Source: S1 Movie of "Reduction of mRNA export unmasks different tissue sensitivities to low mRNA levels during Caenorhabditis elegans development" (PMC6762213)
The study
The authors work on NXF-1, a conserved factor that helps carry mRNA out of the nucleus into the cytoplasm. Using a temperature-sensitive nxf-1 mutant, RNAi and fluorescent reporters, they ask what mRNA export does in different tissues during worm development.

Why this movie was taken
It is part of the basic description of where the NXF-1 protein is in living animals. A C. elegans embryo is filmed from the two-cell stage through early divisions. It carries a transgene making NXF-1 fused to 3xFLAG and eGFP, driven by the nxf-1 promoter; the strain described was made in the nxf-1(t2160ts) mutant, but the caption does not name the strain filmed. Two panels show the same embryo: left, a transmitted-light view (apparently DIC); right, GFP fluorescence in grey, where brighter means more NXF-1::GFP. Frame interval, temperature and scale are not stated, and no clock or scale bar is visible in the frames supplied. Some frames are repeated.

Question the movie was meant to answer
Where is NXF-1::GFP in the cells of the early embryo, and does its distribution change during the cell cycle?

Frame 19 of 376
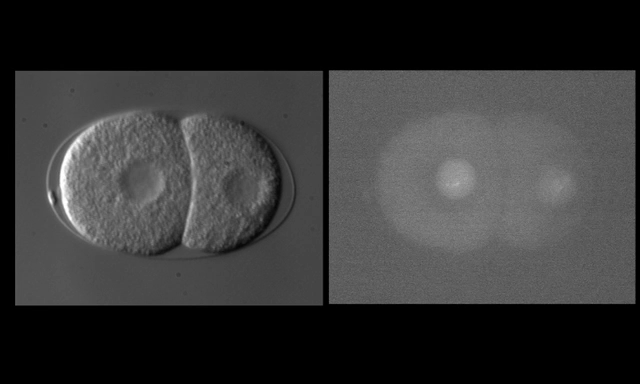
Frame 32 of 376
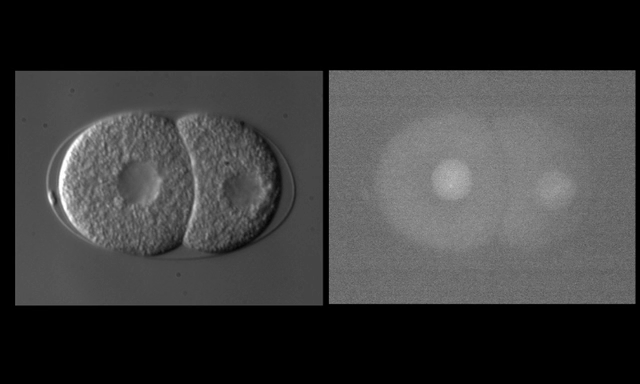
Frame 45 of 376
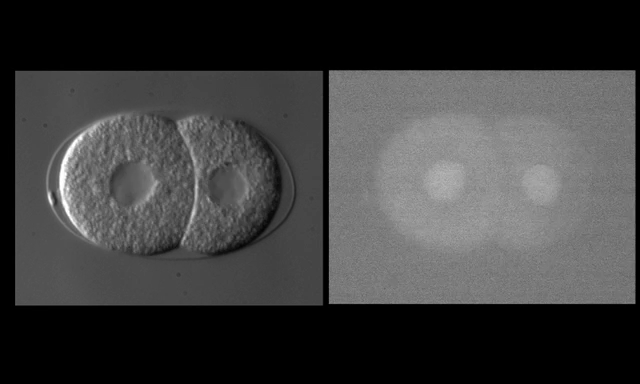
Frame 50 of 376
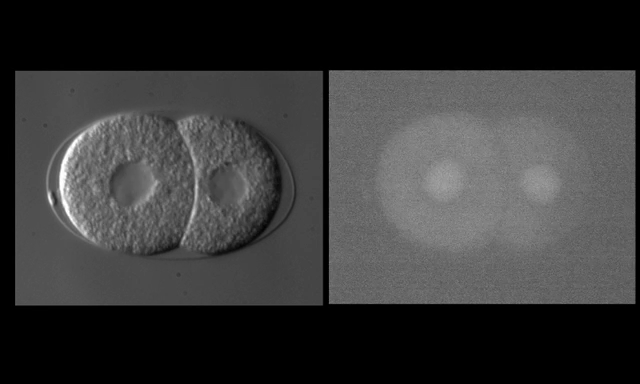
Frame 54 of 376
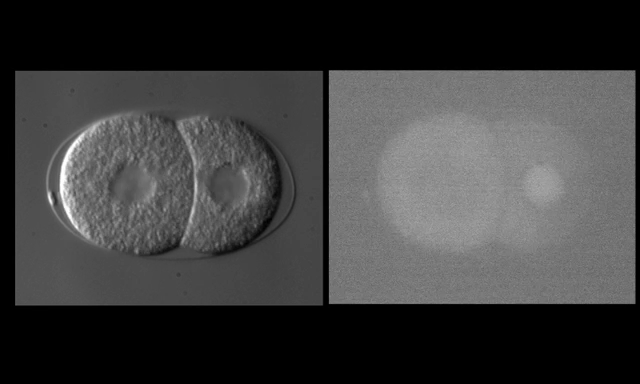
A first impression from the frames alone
Germline cells may lose their NXF-1 foci at about the same time as somatic neighbours but keep the nuclear barrier much longer. Seen: P1's foci fade at about the same sampled moments as AB's (roughly frames 19-33), yet AB's pool is gone by frame 54 while P1 still holds its pool at 75. P2's focus is weak at 257-259 and not evident by about 278-289, no later than EMS's, yet EMS loses its barrier by about 338 and P2 still holds a disc at 375. In ABa, ABp and EMS, loss of foci precedes barrier loss by only a few sampled moments. Known: P cells divide later than their somatic sisters. Inference: the extra germline delay may fall largely after the foci disassemble, in late interphase or prophase, so loss of foci and barrier failure may be controlled separately. An alternative is that P-cell foci are weaker and drop below detection early. The notes treated foci loss as a fixed early step and did not compare the intervals.

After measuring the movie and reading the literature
One germline nucleus loses export-factor spots, opens late
In one filmed worm embryo, the visible spots of an mRNA-export protein disappear from the germline cell P2 slightly before they do from its sister EMS, yet P2 keeps its nuclear pool of the protein at least about twice as long afterwards; whether P2's spots were truly gone or just out of focus could not be settled.

NXF-1 carries mRNA out of the nucleus. In this embryo it fills each interphase nucleus and gathers in a few bright foci. The foci vanish first; later the nuclear pool spills out as the nucleus opens for division. The first reader proposed that germline cells lose foci with their somatic neighbours but open much later.

The claim needs z-stacks, to know that P2's foci are gone and not just out of plane. None exist, and my substitute failed: blurring real P2 images by two pixels hides the focus but leaves the nuclear edge unchanged. Defocus remains the main rival.

The movie holds only 44 independent time points. One embryo gives two germline-somatic sister pairs, and the effect is clear in one of them. P2's focus is seen through frame 267; its sister EMS keeps foci until 276-280. EMS begins to open seven points after its last clear focus. P2 still holds a weakening pool at the end, at least thirteen points after its own. Dimming EMS to P2's contrast does not reverse the order. In-focus artificial spots of P2's last strength were always found and no real sample passed, though spots under 0.6 of the pool were often missed.

The other pair is weak. P1's gap is about six points against two or three for AB, but P1's foci are dim and streaky. Fig 3A1' shows another embryo in which P1 has a bright focus and AB has none, the opposite of simultaneous loss. Somatic gaps are not uniformly short either: EMS's seven matches or exceeds P1's six, so a germline rule is not established.

Counted from birth, visible foci last about 15-16 points in all four four-cell nuclei (14-16 at matched contrast); the ABa value depends on the threshold. This is a pattern in one embryo, not evidence of a timer.

The cause is untested. Nothing here marks S phase, chromatin or the envelope. P2 is reported to have the longest S phase of the four cells, so its foci could go during replication, and the late-interphase or prophase inference is not shown. Germline silencing of transcription is equally open.

The source paper reports nuclear localisation and mitotic dispersal, not foci timing. The nearest result is a preprint on polymerase foci that are present in S phase and fade in prophase. Late P-cell division is known. What is left is one P2-EMS difference. Z-stacks with histone and PCN-1 markers, in wild type and pie-1 embryos, would decide.

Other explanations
1. P2's foci leave the single focal plane or drop below detection. For: 2 px of blur hides them with no edge change; spots below about 0.6x pool are often missed; P2's disc looks blurred by eye after about frame 331. Against: in-focus spots of the last strength are found, none return in 13 points, whole-image DIC sharpness is steady. About 35%; for P1, dim and streaky, about 60%.
2. Germline silencing of transcription (PIE-1) removes P2's foci early, independent of the cell cycle. For: P2 fades steadily from t24 (37 to 13) while EMS stays near 28-32 to t27 and shows more foci. Against: visible lifetime matches the other three cells. About 20%; untested.
3. Foci mark S phase and P2 has a long late interphase or prophase. For: SL1-cluster Pol II foci are present in S phase and fade in prophase. Against: P2 is reported to have the longest S phase, predicting longer-lived foci than in EMS; not seen. About 15%.
4. The gap simply scales with cell-cycle length, with nothing germline-specific (order AB < ABa/ABp < EMS < P2). Fits the four-cell values; EMS at 7 versus P1 at 6 favours it over a germline rule. A description, not exclusive of 2 or 3.
5. Display scaling or bleaching: under 5%, since nuclei share each frame and SNR is scale-free.

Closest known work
NEAREST: PMC12803116 (opened, passages; 2026 preprint): GFP::Pol II and Pol III form two prominent embryonic nuclear foci at the 5S rDNA-SL1 cluster; Pol II foci are present in S phase, diminish in prophase, disperse in mitosis, re-form in daughters. Same: bright nuclear foci each cycle, lost before or around mitosis. Differs: polymerase, not NXF-1; no germline-somatic comparison or focus-to-breakdown interval in the passages read. That NXF-1 foci are the same sites is untested. Left as new: NXF-1 foci timing by cell, and one P2-EMS difference in one embryo.
PMC7771872 (opened, passages): P2 has the longest S phase of the four cells, AB a shorter one than P1. Bears against the prophase reading; no foci.
PMC7859328 (opened, passages; review): P1 divides about 2 min after AB through replication, ATL-1/CHK-1, PLK-1 and CYB-3. No foci.
PMC7255879 (opened, full): less CYB-3 in P2 than EMS.
PMC5058509 (opened, passages): interphase times in the four cells under replication stress. No foci.
PMC11822377 (opened, passages): ATTF-6; says C. elegans does not seem to form a histone locus body.
PMC9641140 (opened, passages): most embryonic cells show no detectable G1 or G2.
PMC5047676 and PMC4033775: not in the open collection.

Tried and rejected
Edge width as proof that P2 stayed in focus (used in my first version, 9.2 -> 6.1 px): withdrawn, since 2 px of blur hides the focus with no edge change and real widths scatter (medians 6.6-8.9 px). Raw frames or 89 displayed states as independent: rejected, 44 points remain. One SNR cut for ABa: unstable, gap 2-8 samples. Dim P2 signal making EMS look later: rejected, EMS's last focus stays at 271-276 at matched contrast. Display scaling: only same-frame contrasts and SNR used. A jump near frame 254: DIC correlation there is ordinary (0.89-0.998). GFP noise correlation cannot find duplicates (0.86-0.93 throughout). Automatic ABa, ABp and EMS positions before frame 206 were off-target and dropped. Histone locus body as focus identity: reported not to form in C. elegans.

